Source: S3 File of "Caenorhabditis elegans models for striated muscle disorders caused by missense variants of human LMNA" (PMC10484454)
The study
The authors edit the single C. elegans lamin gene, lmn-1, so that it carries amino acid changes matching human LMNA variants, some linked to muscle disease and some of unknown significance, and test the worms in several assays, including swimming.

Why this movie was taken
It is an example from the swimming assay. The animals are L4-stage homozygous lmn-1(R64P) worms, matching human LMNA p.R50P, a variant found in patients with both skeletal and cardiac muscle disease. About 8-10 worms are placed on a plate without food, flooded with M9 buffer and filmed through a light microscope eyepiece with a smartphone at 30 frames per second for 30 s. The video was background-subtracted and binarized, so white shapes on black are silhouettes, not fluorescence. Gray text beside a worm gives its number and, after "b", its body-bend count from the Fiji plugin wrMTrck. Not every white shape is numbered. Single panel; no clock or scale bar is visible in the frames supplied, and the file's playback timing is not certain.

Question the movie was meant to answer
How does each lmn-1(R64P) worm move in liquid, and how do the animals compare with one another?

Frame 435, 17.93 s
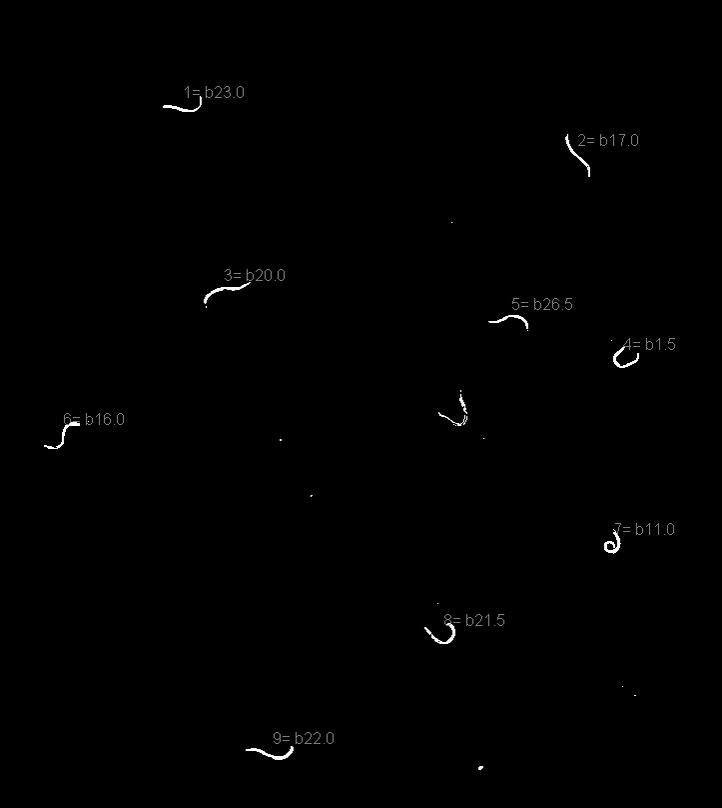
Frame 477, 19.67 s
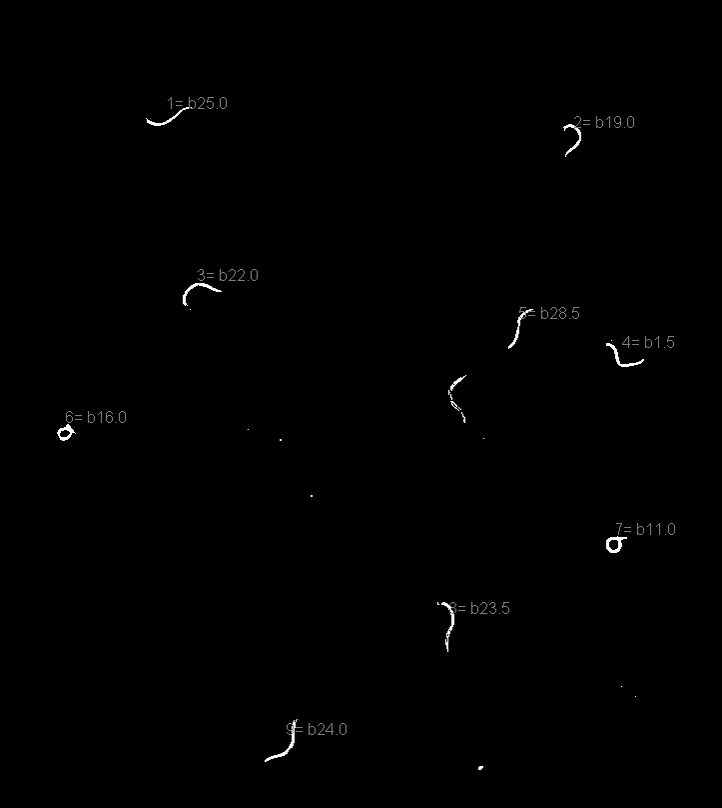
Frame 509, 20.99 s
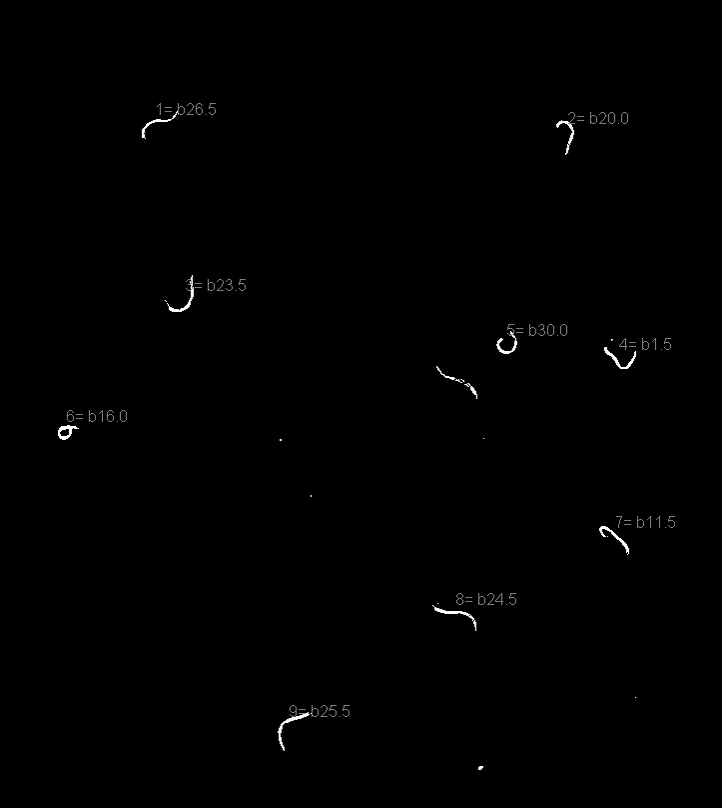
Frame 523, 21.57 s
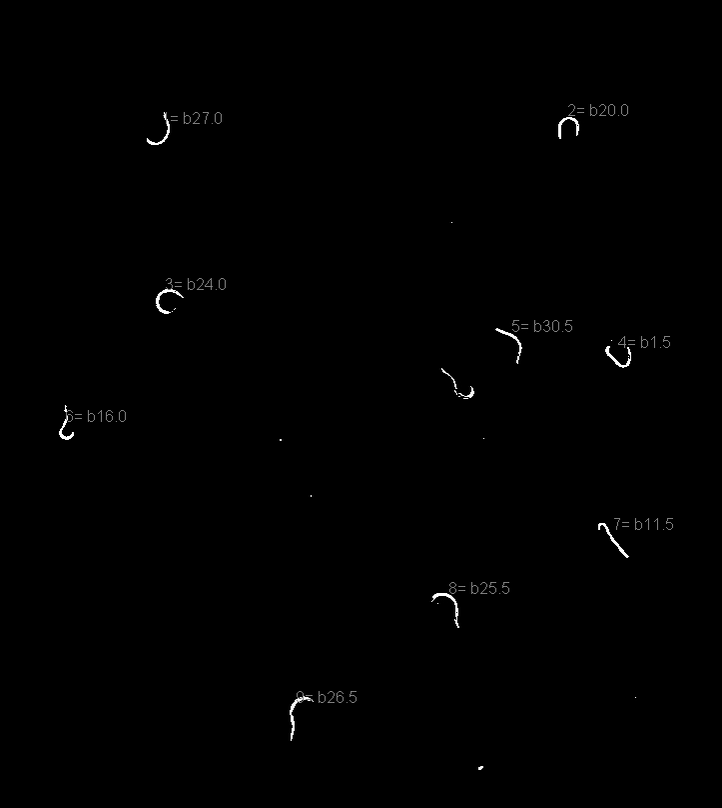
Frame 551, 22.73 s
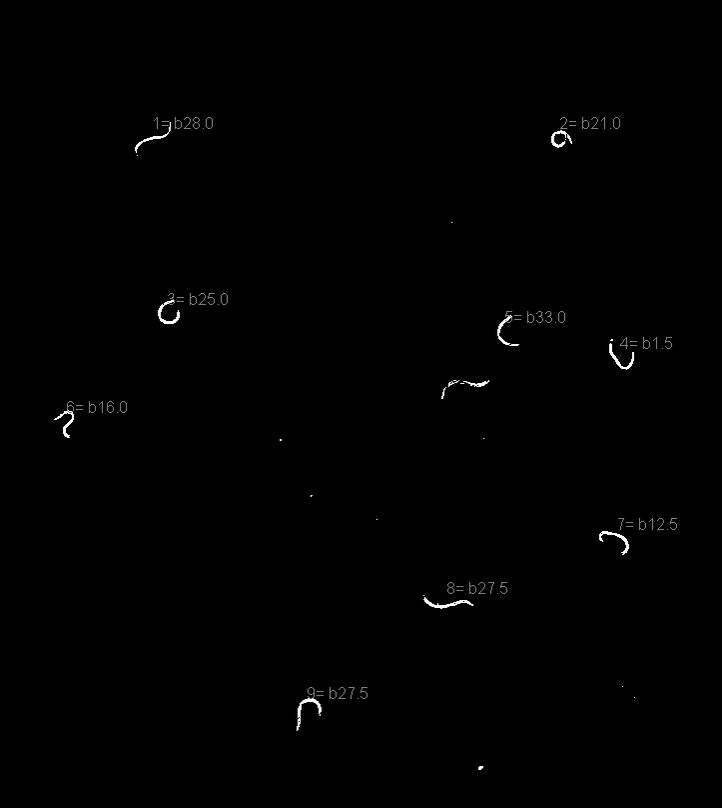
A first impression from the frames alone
Long closed-ring coils that end as a bend creeps along and off the body. Seen: in each episode the worm goes from S to hook to ring. The ring is held for about 1.5-2.7 s, the end that bent first slowly projects past the crossing, and the ring opens into a hook or S with the old bend at the other end. The sequence occurs once in worm 7 and twice in worm 6. Worms 1, 2, 3, 5 and the unnumbered worm make similar tight curls that mostly open within about 0.2-0.6 s. Established: bends normally travel along the body through motor neuron drive, proprioceptive coupling and GABAergic relaxation of the opposite side. Inference: the coil is a very slow, over-deep travelling wave rather than locked muscle, which points to slow propagation or late inhibition. A normal bent-posture rest or slow muscle relaxation is not excluded.

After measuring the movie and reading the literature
Slow worms hold ring-shaped bends for seconds
Two of ten filmed mutant worms, while moving slowly in liquid, closed a very deep bend into a ring for 1.7-2.8 seconds, during which the bend paused or crept before moving on along the body, much like a drawn-out version of an ordinary deep turn.

What cannot be said comes first. Binary silhouettes show neither muscle nor neuron activity, so late inhibition is untested; head and tail were not identified; and one movie per strain cannot support a genotype effect.

The rings are real. In the R64P movie 2 of 10 worms make three complete long rings, lasting 2.5 s (worm 7), 2.8 s and 1.7 s (worm 6), and a fourth is cut off by the end of the film. Everyone else in the movie stays closed for at most 0.66 s. The count does not depend on the hole-size threshold, and no frames repeat.

To see whether the bend travels, I fitted the midline forward and backward through each coil. Both directions agree on which end is which in 3 of 3 coils. The bend crosses mid-body during every ring and leaves toward the other end, while waves before and after run the same way. That argues against muscle that locks and then lets go everywhere at once. But the ring is not simply a creeping wave: in each coil the bend is almost still for 0.4-1.6 s, it moves only 0.18-0.32 body length while closed, and one fixed pattern accounts for 88-95% of the curvature. 'Dwell, then travel off' describes it better.

Is slowness enough? The same worms show equally slow, deep waves with no ring, and so does a wild-type worm, though that fit is noisy. Yet wild type spent 47 worm-seconds moving slowly without one long ring, against four rings in 46 worm-seconds for R64P. This goes against explaining the rings by a slow state alone. It is not strong evidence for lamin either: most of that wild-type time is one animal, and long rings occur in 2 of 6 Y59C and 1 of 9 K331Q tracks but 0 of 10 L535P worms, the allele called most severe.

The paper reports only bend rates and a swimming score (Fig 3, Table 1); posture is absent from the review passages too. Fig 3A resembles the L535P movie, so the example controls deserve caution.

Swimming worms are known to stop and curl into an O or 6, and deep crossing bends that propagate along the body are established omega and delta turns. Normal swim quiescence lasts minutes, not seconds. I read the rings as drawn-out deep turns with a dwell, at about 60%. What remains new is small: the duration and dwell in two worms. A blinded comparison of slow-moving animals from many movies would be needed to test more.

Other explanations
1. Brief pause in a bent posture (about 20%, overlaps the main reading): for, 0.4-1.6 s below 0.1 BL/s in each of 3 coils and 88-95% fixed-pattern power. Against, the bend then travels off in 3 of 3. Classical swim quiescence is a poor match: wild-type bouts have a median of 4 minutes.
2. Muscle contracture or slow relaxation, releasing everywhere at once (about 7%): the near-standing phase fits; sequential exit in 3 of 3 kymographs does not.
3. Lamin-related change in bend propagation or inhibition (about 10%): for, long rings in 5 worms from 3 mutant movies, 0 of 9 wild type despite similar slow time. Against, 0 of 10 L535P worms; few animals; one movie per strain. GABA-deficient worms show more swim quiescence, but nothing here measures GABA.
4. Silhouette artefact (about 3%): fits agree in both directions, and the count in this movie does not depend on threshold.

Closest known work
Nearest: PMC5030097 (opened, passages). Coiled crawling worms are a body wave plus a large curvature pulse that propagates head to tail (omega and delta turns). Same: a deep self-crossing bend that travels. Differs: crawling on agar, no lamin mutants.
PMC4102393 (opened, passages): swimming C. elegans 'can sometimes stop and curl up' into O or 6; percent time curled is scored and rises with age. Same posture in liquid; bend travel not described in passages read.
PMC7884385 (opened, passages): spasm-like curling of aged bcat-1 RNAi worms in liquid, also scored in controls.
PMC2834598 (opened): wild-type swim quiescence lasts minutes; loss of GABA increases quiescence. Differs: far longer than these rings.
PMC4053756 (opened, passages): emr-1 (emerin) mutants are aldicarb-hypersensitive; lamin mutants' swimming posture not reported there.
PMC10751582 (abstract only): mild swimming defect in a tagged lamin strain.
Left as new: only that 1.7-2.8 s rings, with a dwell then exit, occur in 2 of 10 R64P worms in one movie.

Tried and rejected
Against my reading: matching on slow time did not remove the difference (R64P 4 rings in 46 slow worm-seconds, wild type 0 in 47), so 'slow state' alone is rejected as sufficient. My earlier statement that worm 6's second coil never stops was wrong: 0.58-0.83 s is below 0.1 BL/s. Curvature during rings is mostly one fixed pattern (88-95%).
Rejected: whole-ring contracture (sequential exit, 3 of 3) and gap-filling or end-swap artefact. Not supported: a mutant-versus-wild-type claim (0 of 10 L535P; single movies).
Limits: slow-time in L535P (31 s) includes about 12 s from two plate-edge tracks; the Y59C fit was poor (cost 0.61); worm 6 'pre' and wild-type worm 2 fits were noisy (cost 0.41, 0.62); worm 6's first coil is less certain than the others (1.8 px). A check returned nothing and was rerun in parts.

